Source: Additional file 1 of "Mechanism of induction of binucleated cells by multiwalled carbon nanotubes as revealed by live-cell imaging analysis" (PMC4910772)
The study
The authors add multiwalled carbon nanotubes (MWCNT-7, fibres about 100 nm in diameter and of varied length) to the medium of cultured MDA-435 human cells, described as a breast cancer line, and use confocal live-cell imaging to study how the fibres interact with cells and whether they affect cell division.

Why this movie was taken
It looks at the contact between living cells and nanotubes at the highest concentration used, 50.6 µg/mL. Chromosomes carry mCherry–histone H3 (red) and centromeres carry EGFP–CENP-A (green); the grey image appears to be transmitted light. There is a single panel, filmed with a 60× objective. Frames are 5 min apart; the printed clock runs from 0 to 13 h 35 min. Optical sections were taken every 2.0 µm, but how they were combined for this movie is not stated. No labels in the frames say which objects are nanotubes. Scale bar 41 µm.

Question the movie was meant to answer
Do the cells take up the added nanotubes, and if so, which cells, when, and where are the fibres afterwards?

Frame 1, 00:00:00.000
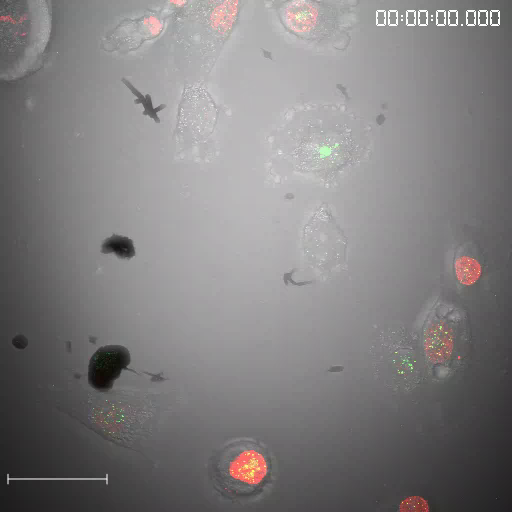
These are human MDA-435 cells, which crawl over the substrate, and the experiment asks whether they engulf the carbon nanotubes around them. Known uptake routes in other cells include actin-driven wrapping of large particles by the membrane, which delivers them into vesicles; fibres longer than a cell can resist full enclosure. Histone H3 marks chromatin and CENP-A marks centromeres, so nuclear position and division can be followed while opaque material moves relative to them.

Most labelled cells are in interphase, with rounded or oval nuclei sprinkled with separate centromere dots. The large round cell at the upper left edge carries H3 in a narrow band, possibly a metaphase plate. Several cells show little H3, probably from uneven expression, and one has a single large CENP-A accumulation.

The dark branched rods and compact clumps are probably nanotube agglomerates, since single 100 nm fibres would be hard to resolve. Most lie in cell-free space. The largest, about 17 µm across and as big as a nucleus, sits against the margin of a thinly spread cell. Adjacency does not show uptake, and the faint specks over this clump could be scatter or signal from a cell it overlaps. No internalisation is established yet.

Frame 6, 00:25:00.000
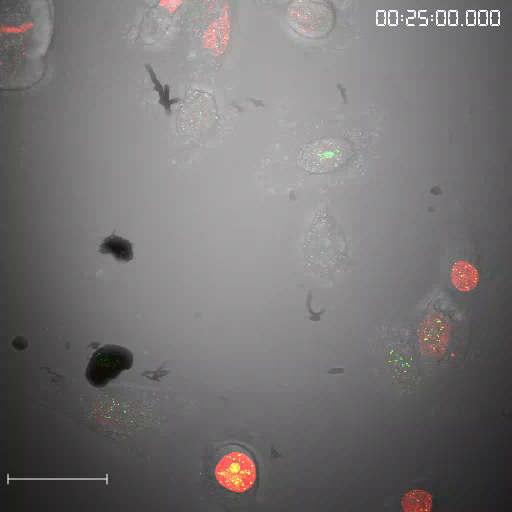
One nanotube agglomerate has reached a cell, but no uptake is visible. The branched rod moves about 10 µm and turns, meeting the edge of a weakly labelled cell by about 15 min and staying beside it to 25 min. The cell body hardly shifts, so it did not crawl to the rod. Drift probably brought the fibres in, because loose pieces elsewhere also move and rotate, although pulling by fine membrane extensions cannot be excluded. The hook-shaped piece instead moves away from the cell it lay beside, so proximity alone did not hold it.

The largest clump remains at the spread cell's margin without being engulfed. Its specks persist within its outline, which favours scatter or emission from the clump over signal from an overlapping cell.

In the large round cell, H3 now forms a sharper, straighter band, supporting metaphase or late prometaphase. Fainter H3 spots off the band may be unaligned chromosomes; sister chromatids have not visibly separated.

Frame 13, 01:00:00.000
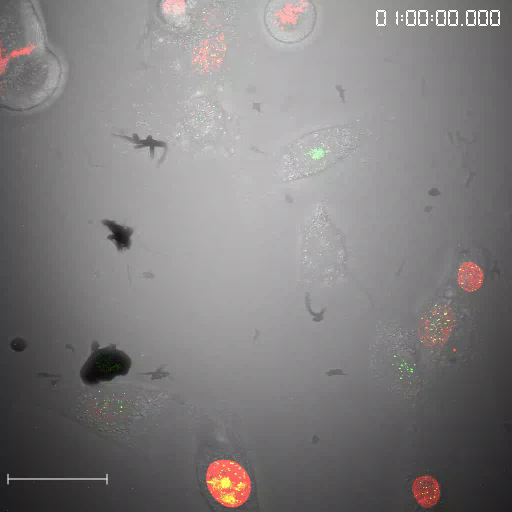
Cells are changing shape and progressing through mitosis, but none has visibly engulfed an agglomerate. The branched rod keeps touching the weakly labelled cell until about 40 min, then swings away and lies clear of its granular body by 60 min. This weakens the idea that the membrane had captured it, although thin, granular cytoplasm may still reach it. Other agglomerates also turn, so drift and tumbling explain the motion more simply. The largest clump still rests against the spread cell's margin.

In the large round cell, H3 remains a single band, now tilted and shifted, while the cell surface bulges and indents beside it. Without separated chromatids, this indentation is not evidence of cytokinesis; the persistent plate suggests a prolonged metaphase, with cause unknown. Another rounded cell now shows irregular H3 clumps, possibly prometaphase, though a focus change could contribute. The cell with the large CENP-A accumulation elongates, as does the bright H3 cell, probably through cytoskeletal remodelling during spreading or crawling.

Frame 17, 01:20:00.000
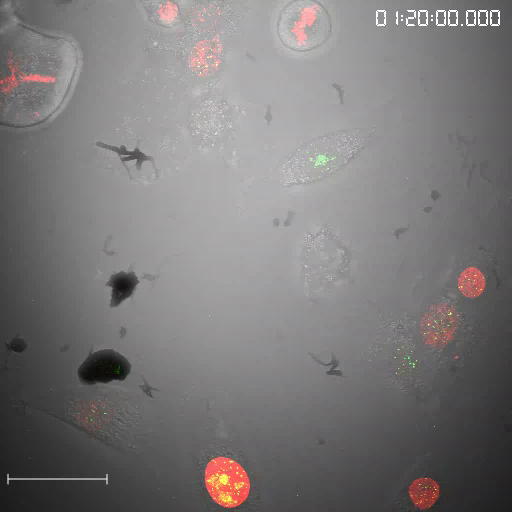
A cell probably reaches the branched rod with thin, active membrane. Faint wavy outlines appear beside the rod from about 65 min, change shape between frames, and form a loop under its side branches by 80 min. They look like ruffles, the actin-driven folds that precede engulfment in other cells, though loosely held fibres could contribute. This revises my view that the rod lay clear of the cell, but it is not yet enclosed. The smaller dense clump jumps about 16 µm between 70 and 75 min while the piece it approaches barely moves; uneven flow or pulling by an unseen process could explain this.

In the large round cell, more of the chromatin comes into view and H3 forms a branched plate, not the single band I described. That suggests a multipolar spindle, with spots near the cortex possibly unaligned chromosomes. In the other rounded cell, scattered H3 clumps gather into a band, supporting chromosome congression toward metaphase.

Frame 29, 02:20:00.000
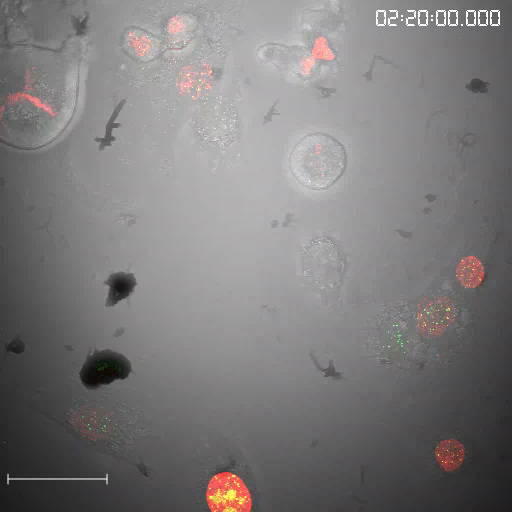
One cell completes chromosome segregation despite the surrounding nanotubes. Its H3 plate splits into two bands by 1:50, anaphase, and the compact masses move further apart by 2:00 as the cell bulges irregularly. By 2:20 the masses lie close together among blebs and protrusions, probably daughters re-spreading, though complete cytokinesis is not clear. The cell that had just congressed its chromosomes is therefore not blocked, whereas the large cell still holds its branched plate, consistent with the spindle checkpoint delaying its anaphase.

The elongated cell with the CENP-A accumulation rounds up between 1:40 and 1:50, and that signal disappears from view. Faint, scattered H3 near its centre by 2:20 suggests mitotic entry, although partial detachment could also round it.

Uptake remains unproven. The branched rod turns through roughly a right angle and its loop is no longer visible, weakening my ruffle reading. Another agglomerate reaches the large mitotic cell's margin by 1:45 and stays; from about 2:10 a bleb swells right beside it, so it probably sticks to the cell surface, though bleb and fibres may be unrelated. A dark piece now abuts an interphase nucleus near the upper rounded pair; it could lie inside, above or below that cell.

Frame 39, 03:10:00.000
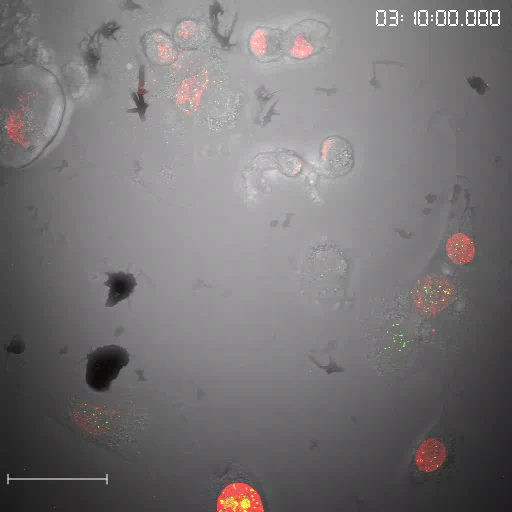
The cell that rounded up earlier goes through mitosis, confirming mitotic entry. Its H3 gathers into a plate by 2:30 and splits into two bands by 2:45. The cell then elongates and pinches, and by 3:10 two blebbing halves remain joined by a narrow bridge, so the furrow worked but abscission is unproven. The earlier divider now forms two rounded, adjoining daughters. The large cell's branched H3 plate becomes an irregular cluster without clear segregation, perhaps through spindle rotation or loss of chromosome alignment.

The large cell's bleb keeps its agglomerate and enlarges, and by 2:50 a second agglomerate has joined the first in a chain pointing outward. That persistence favours surface adhesion. More blebs pile up behind it; they could belong to this cell or to an unhealthy neighbour.

At the right margin, a cell's nucleus advances about 10 µm while a fibre bundle approaches from ahead, ending beside a thin curved edge. Crawling membrane may be capturing the fibres, but overlap remains possible. The piece beside the upper interphase nucleus is no longer visible there. The branched rod gains mCherry-channel signal, possibly scatter or attached cell material. The largest clump turns and loses its specks, arguing against nuclear centromeres; it stays outside the spread cell.

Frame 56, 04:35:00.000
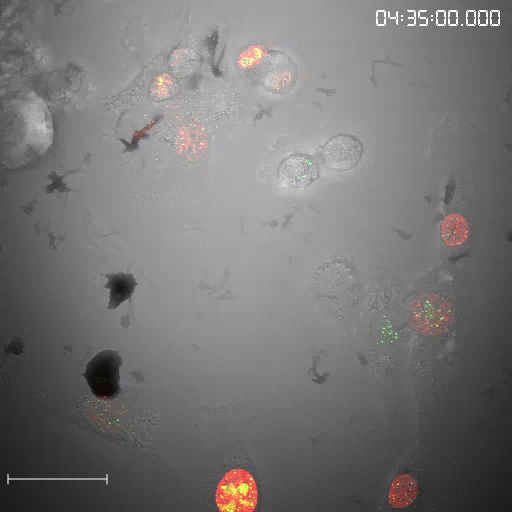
The spread cell beside the branched rod is probably holding it at its surface. The cell's nucleus advances steadily, about 20 µm in all, and the rod, after swinging its long arm toward the nucleus by 4:05, ends up displaced the same way, while the dark clump in open space stays put. By 4:35 granular cytoplasm and a faint curved edge lie around the rod. This favours adhesion or early wrapping over free drift, though its continued turning argues against tight enclosure. A second cell may pull on it too: the fibre chain hanging from the large mitotic cell's bleb reaches the rod at 3:45 and is clear of it by 3:55, just before the rod swings. The chain stays with the bleb.

At the right margin, fibres remain just ahead of a nucleus that advances another 8 µm, supporting attachment but not uptake; another piece now lies behind it.

The large mitotic cell's H3 forms two patches at 3:50–3:55, then mostly leaves view, so its segregation is unresolved. The last divider's blebs retract and its halves round up side by side, consistent with mitotic exit. CENP-A brightens in one daughter of the earlier divider, perhaps through focus rather than new loading.

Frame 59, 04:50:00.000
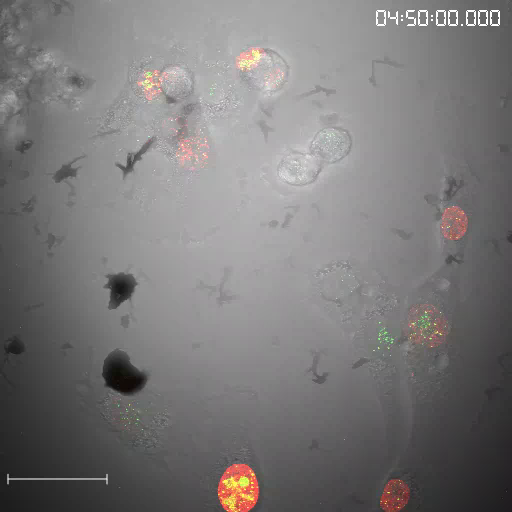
The spread cell beside the largest clump is probably attached to it. Between 4:40 and 4:45 the clump turns, and by 4:50 it has shifted about 9 µm in the same direction and by about the same distance as the cell, while the dark clump in open space stays put. Shared motion favours adhesion and cell traction over drift, but the clump remains outside.

The cell beside the branched rod also keeps its fibres as its nucleus moves about 5 µm. The rod swings and returns, and its mCherry-channel streak nearly vanishes, so orientation-dependent scatter is likelier than attached cell material. Another bundle crosses a faint cell; the CENP-A dots left behind when it departs probably belong to that cell's nucleus. By 4:50 dark material lies beside the neighbouring nucleus, a new uptake candidate whose depth is unknown.

The brighter daughter in the upper pair is surrounded by widening granular cytoplasm, suggesting re-spreading, while its sister stays round.

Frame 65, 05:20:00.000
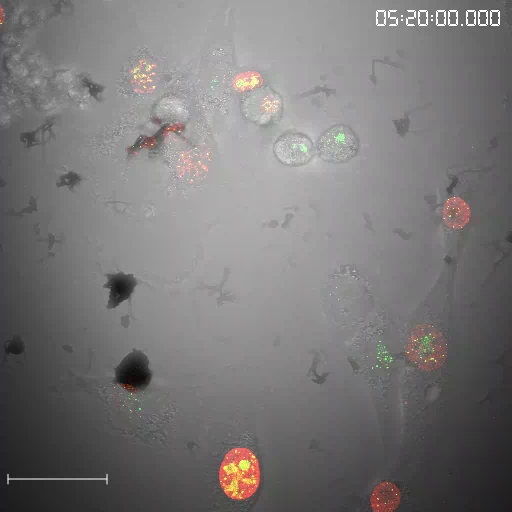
Two cells now meet at the same nanotubes, so it is unclear which one gathers them. By 5:00 the dark material beside the spread cell's nucleus has swung downward, so my uptake candidate was not yet firmly enclosed. By 5:05 it meets the branched rod, which has pivoted with its inner end toward the nucleus, and from 5:10 to 5:20 the joined fibres stay together while other pieces still turn. The upper daughters separate: the round one shifts about 11 µm as its sister spreads, and its lower margin touches the joined fibres throughout. Adhesion to the daughter, to the spread cell, or to both fits.

A faint, changing arc lies well beyond the rod, probably the spread cell's ruffling leading edge, which places the fibres over its lamella. In fibroblasts, rearward actin flow carries beads bound to the lamellipodium toward the nucleus (PMC5299216) and could act here. mCherry-channel signal spreads along the fibres, probably as scatter; depth and enclosure remain unknown.

Both halves of the last divider now show CENP-A clusters, so centromeres went to each; focus could explain the brightening. The cell below the largest clump edges about 5 µm nearer, without engulfing it.

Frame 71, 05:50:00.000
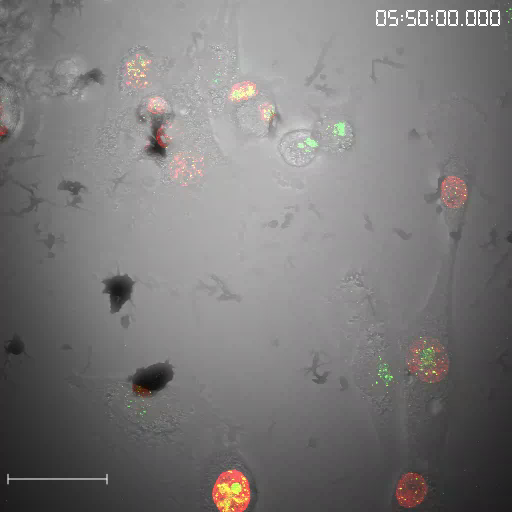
Migrating cells are carrying attached nanotubes, but none is clearly inside. At the right margin, the cell's nucleus advances about 9 µm, and a dark piece on its trailing process follows by about 10 µm while pieces in open space barely move, so adhesion fits better than drift. Fibres that were ahead now lie against the nucleus, and a faint arc farther on is probably a new lamella; fibres sliding over or under the cell would look the same.

The joined fibres swing beneath the round daughter but stay fixed to its lower margin, so its hold now looks stronger than the spread cell's. H3 appears inside the daughter, probably its nucleus entering focus. A dark piece reaches the rounded lower daughter of the earlier divider at about 5:35 and lies beside its nucleus by 5:50 as that cell begins to flatten, a new attachment of unknown depth.

The largest clump pivots outward about its contact with the cell, suggesting local attachment without engulfment. The bright H3 cell below shows a ruffled margin at 5:25, then its nucleus abruptly retreats by 5:30, so that approach captured nothing. One of the last divider's daughters loses its sharp round outline, probably starting to re-spread.

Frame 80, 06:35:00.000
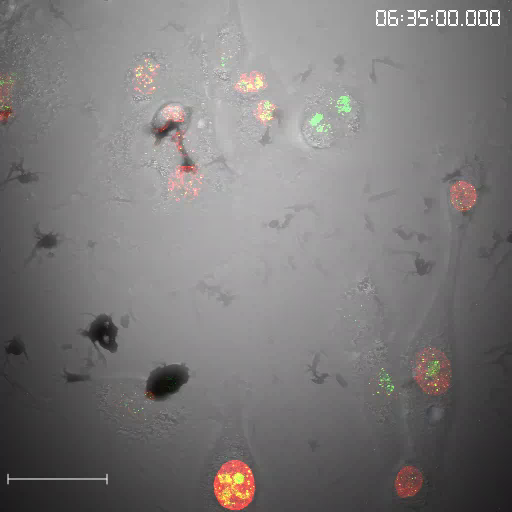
The spread cell now holds the fibre bridge close to its nucleus, the strongest uptake candidate so far. A strand from the round daughter reaches the nucleus by 6:05, thins into a straighter link by 6:20 and keeps its dark end against the nuclear margin to 6:35. Membrane or cytoskeletal traction could anchor and stretch it, but a strand lying over the cell would look the same, and the mCherry-channel band at the contact may be scatter.

At the left edge, a large rounded cell flattens between 6:00 and 6:35 into a granular sheet around an interphase-like H3 nucleus with scattered CENP-A, and the blebs beside it collapse; the agglomerate on their tip is held to 6:20. This could be the large mitotic cell, or a daughter, leaving mitosis, but it was out of view in between.

The last divider's halves lose their separate round outlines and share one oval contour around two CENP-A clusters by 6:35. Overlapping, re-spreading daughters could produce this, as could cytokinesis failure.

The largest clump shifts about 6 µm outward, still uningested. The open-space clump, after holding still to 6:25, moves about 18 µm with no visible cell attached, so its earlier stillness was a weaker control for drift than I implied.

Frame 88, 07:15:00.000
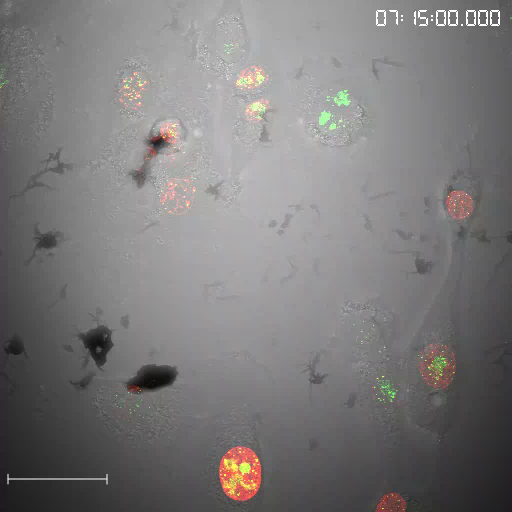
The spread cell loses its hold on the fibre bridge, which weakens my best uptake candidate. The strand still reaches the nuclear margin at 6:55, but by 7:00 its far end has swung clear, and at 7:15 it lies well to the side. It was therefore not firmly enclosed there. The other end stays with the round daughter, which shifts about 8 µm toward the spread cell, so adhesion now looks stronger on the daughter; overlap with its H3 does not prove entry.

At the right margin, the cell's nucleus retreats about 8 µm by 6:55, then partly re-advances. Dark material stays beside it, and by 7:15 seems to lie within the cell's outline. Travelling with a reversing cell favours attachment or uptake, though depth is unresolved.

The last divider flattens into one granular contour around two CENP-A clusters, with no visible boundary, making a binucleate cell more plausible.

The largest clump slides about 6 µm along its cell's margin while that cell's centromeres barely move: attached, not engulfed.

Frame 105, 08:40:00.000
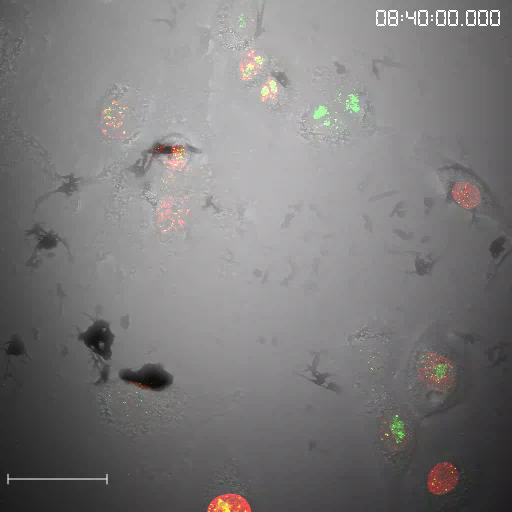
Two cells now hold fibres at or across their bodies, the best uptake candidates yet. The round daughter's compact dark end becomes a straight bar by 8:40, crossing beside its H3 and projecting past both cell margins. The bar stays with the cell as it moves about 10 µm, supporting firm attachment. Its protruding ends rule out complete enclosure; wrapping of the middle and simple draping look alike.

In the spread cell below, a thin rod over the lamella meets the nucleus by 7:25 and stays at its margin while the nucleus advances about 9 µm. It pivots until one end points at the nucleus at 8:00–8:10, where mCherry-channel signal runs onto it, then bends along the nuclear edge. Fibres in, under or on this thin cytoplasm would look the same.

A dark piece keeps beside the lower of two neighbouring nuclei, swinging from below it to above as that nucleus moves about 10 µm, so it too is probably attached. At the right margin, the nucleus retreats until about 8:00, then re-advances behind a broad curved edge. Dark material now borders that edge, weakening my impression that it lay inside.

The suspected binucleate cell keeps one contour as its CENP-A clusters separate from about 12 to 14 µm. The largest clump remains uningested.

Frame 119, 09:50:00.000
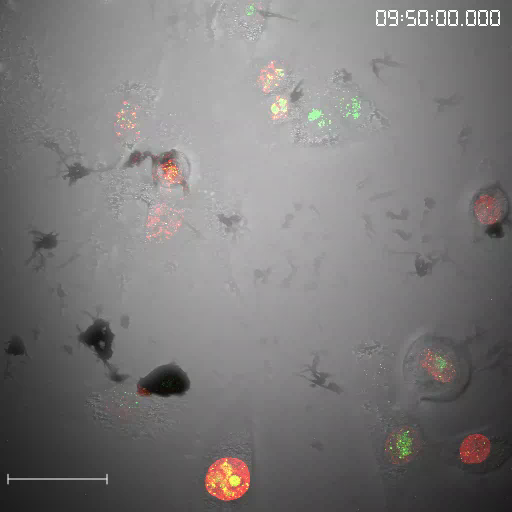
The crawling cell at the right margin reaches a dark clump and carries it. Its nucleus moves about 16 µm toward the clump by 9:05. The cell then loses its broad spread edge and becomes compact and round; as it backs away, the clump follows by about 6 µm and still touches its edge at 9:50. Adhesion fits this better than drift, but the clump remains outside. Rounding probably reflects retraction, since H3 still fills a smooth nucleus.

The round daughter keeps its fibres but not as the fixed crossing bar I described. The bar shrinks to a dark spot by 9:05, and its tail swings down and back before fibres curve around the cell's margin. Such turning argues against tight wrapping and favours surface attachment.

The dark piece beside the two neighbouring nuclei travels about 9 µm with both, while central open-space fibres stay put, strengthening the case for attachment. The largest clump slides about 8 µm along its cell's margin, uningested; the bright H3 cell below advances toward it after 9:15.

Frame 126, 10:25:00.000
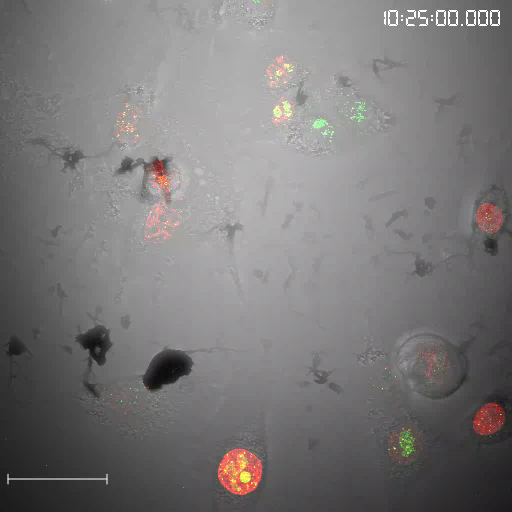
The spread cell beside the largest clump probably still holds it by a small adhesion. The clump pivots outward with its narrow tip near the cell margin while the cell's centromeres hardly move, and the mCherry-channel patch at that tip fades. The clump remains outside. A tail from the neighbouring agglomerate swings about 10 µm along the same margin without being enclosed, so it is free to move there. The bright H3 cell drifts sideways, so its approach captures nothing.

At the right margin, the rounded cell lengthens and reverses direction. Its nucleus shifts about 4 µm and the attached clump about 6 µm the same way, supporting adhesion. The round daughter carries fibres across and around its body again, with depth still unresolved.

A large cell at lower right closes its crescent-shaped margin into a smooth circle while its H3 becomes rounder and fainter and CENP-A dims. It may be rounding for mitosis, but no condensed chromosomes are visible; partial detachment or focus could explain this. A neighbour crawls toward it, mostly after 10:15.

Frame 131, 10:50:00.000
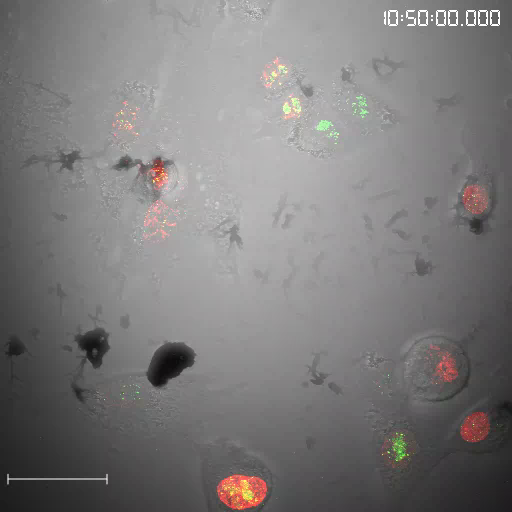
The large lower-right cell is entering mitosis, which confirms that its rounding was mitotic. Its faint, smooth H3 breaks into coarse clumps by 10:40, and by 10:50 these form a brighter, irregular, off-centre cluster. This fits chromosome condensation and prometaphase, when microtubules capture chromosomes; no plate is visible yet. Refocusing could add brightness, but would not readily explain the clumping inside a persistently round cell.

At the right margin, the crawling cell tows its clump. The nucleus drifts only about 4 µm by 10:40, then advances another 6–7 µm in ten minutes; over the interval both nucleus and clump shift about 10 µm in the same direction, while the nearest open-space agglomerate stays put. This is strong evidence for adhesion at the trailing edge, but the clump still lies outside.

The bright H3 cell abruptly pulls its nucleus about 7 µm away from the largest clump between 10:45 and 10:50, and the nucleus flattens, probably through contraction. The clump remains uningested. The round daughter keeps fibres at its margin, but its crossing bar shortens again, consistent with loose surface attachment.

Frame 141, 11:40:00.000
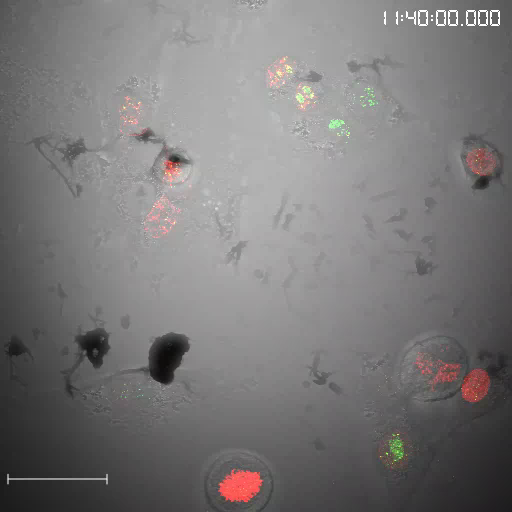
The bright H3 cell below the largest clump enters mitosis, so its abrupt retraction was probably the start of mitotic rounding rather than migratory contraction. It is round by 11:00, its H3 coarsens, and by 11:15 separate chromosome arms project from a rosette that compacts into a dense oval by 11:40, probably late prometaphase or metaphase. Its CENP-A patches fade as it rounds; they may have been excess protein in nucleoli, which disassemble at mitotic entry.

In the large lower-right cell, the H3 cluster opens into a branched array without anaphase, suggesting a multipolar spindle, though incomplete congression could look similar. Its neighbour crawls about 17 µm to its margin, with dark material beside the nucleus by 11:40; depth is unknown.

At the right margin, the cell tows its clump another 15–18 µm, and the clump ends closer to the nucleus but still at the edge. The round daughter's fibre again overlies its body while an outer clump swings around it, favouring attachment over proven uptake.

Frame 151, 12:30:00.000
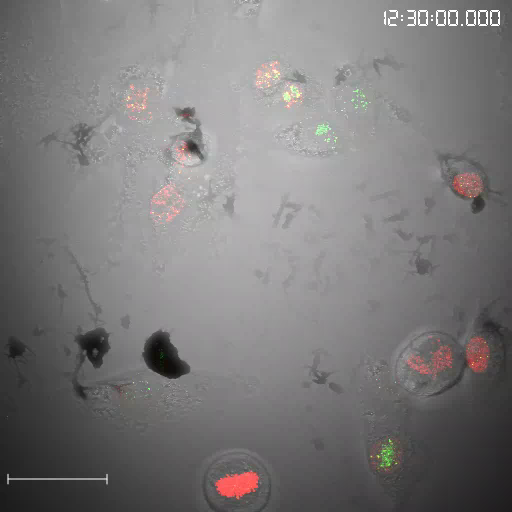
The bright H3 cell below the largest clump has aligned its chromosomes: its dense oval flattens into a compact metaphase plate by 12:30, without anaphase. The large lower-right cell keeps a V- or Y-shaped array for the whole interval, strengthening the case for a multipolar spindle over incomplete congression. Its neighbour's nucleus moves about 13 µm along its margin, and dark material shifts with it to lie just ahead, probably attached to the leading side.

The spread cell beside the largest clump gains a fibre over its body. A thin strand lies along its margin to 12:10, then swings inward by 12:15, and its forked tip sits beside the centromeres to 12:30 with mCherry-channel signal, probably scatter. It is an uptake candidate, though its outer end still leads toward the neighbouring agglomerate's tail, and depth is unknown. The largest clump itself pivots, uningested.

The round daughter moves about 9 µm with a fibre overlying its body throughout, while the linked outer clump swings around it by 11:50. This persistent hold revives partial uptake, though surface anchoring looks the same.

At the right margin, the cell and its clump again move about 10 µm together, now with the clump in front; it remains outside.

A curved margin now seems to enclose only one CENP-A cluster of the suspected binucleate cell, and the clusters are about 20 µm apart, weakening that reading.

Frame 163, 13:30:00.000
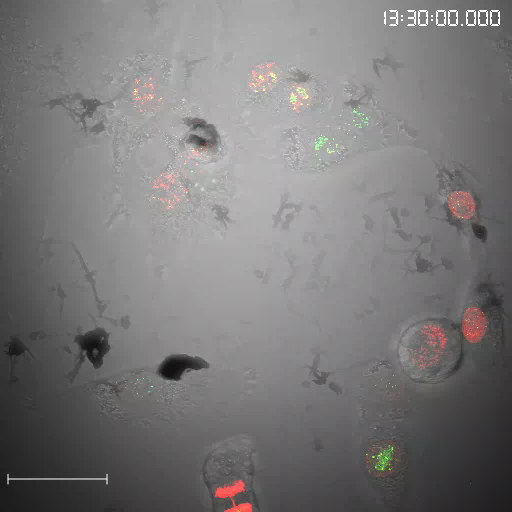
The bright H3 cell enters anaphase beneath the largest clump. Its metaphase plate holds to 13:15, looks broken into a rosette at 13:20, and by 13:25 is two separate masses in an elongating cell. At 13:30 they lie about 8 µm apart with a thin H3 thread still joining them: a chromatin bridge, probably from entangled sisters or a fused chromosome. No dark fibre is visible at the spindle, so a nanotube cause is unsupported. The large mitotic cell narrows its branched H3 array into a curved band without segregating; late congression or spindle rotation could explain this, weakening my multipolar reading.

One half of the suspected binucleate pair draws an agglomerate inward. The agglomerate had stayed at the cell's tip; now its distance from the CENP-A cluster falls from about 12 to 6.5 µm, with granular cytoplasm left outside it. Rearward flow at the surface or transport inside would look alike, but this is a strong uptake candidate.

The round daughter's outer clump closes from about 15 to 9 µm of the cell centre and joins the overlying fibres in a curved mass, by traction or early wrapping. Over the cell beside the largest clump, the forked tip hardly shifts, so it is probably anchored. Both right-side crawlers move 8–12 µm with attached material. Persistent attachment is well supported; complete uptake is not.

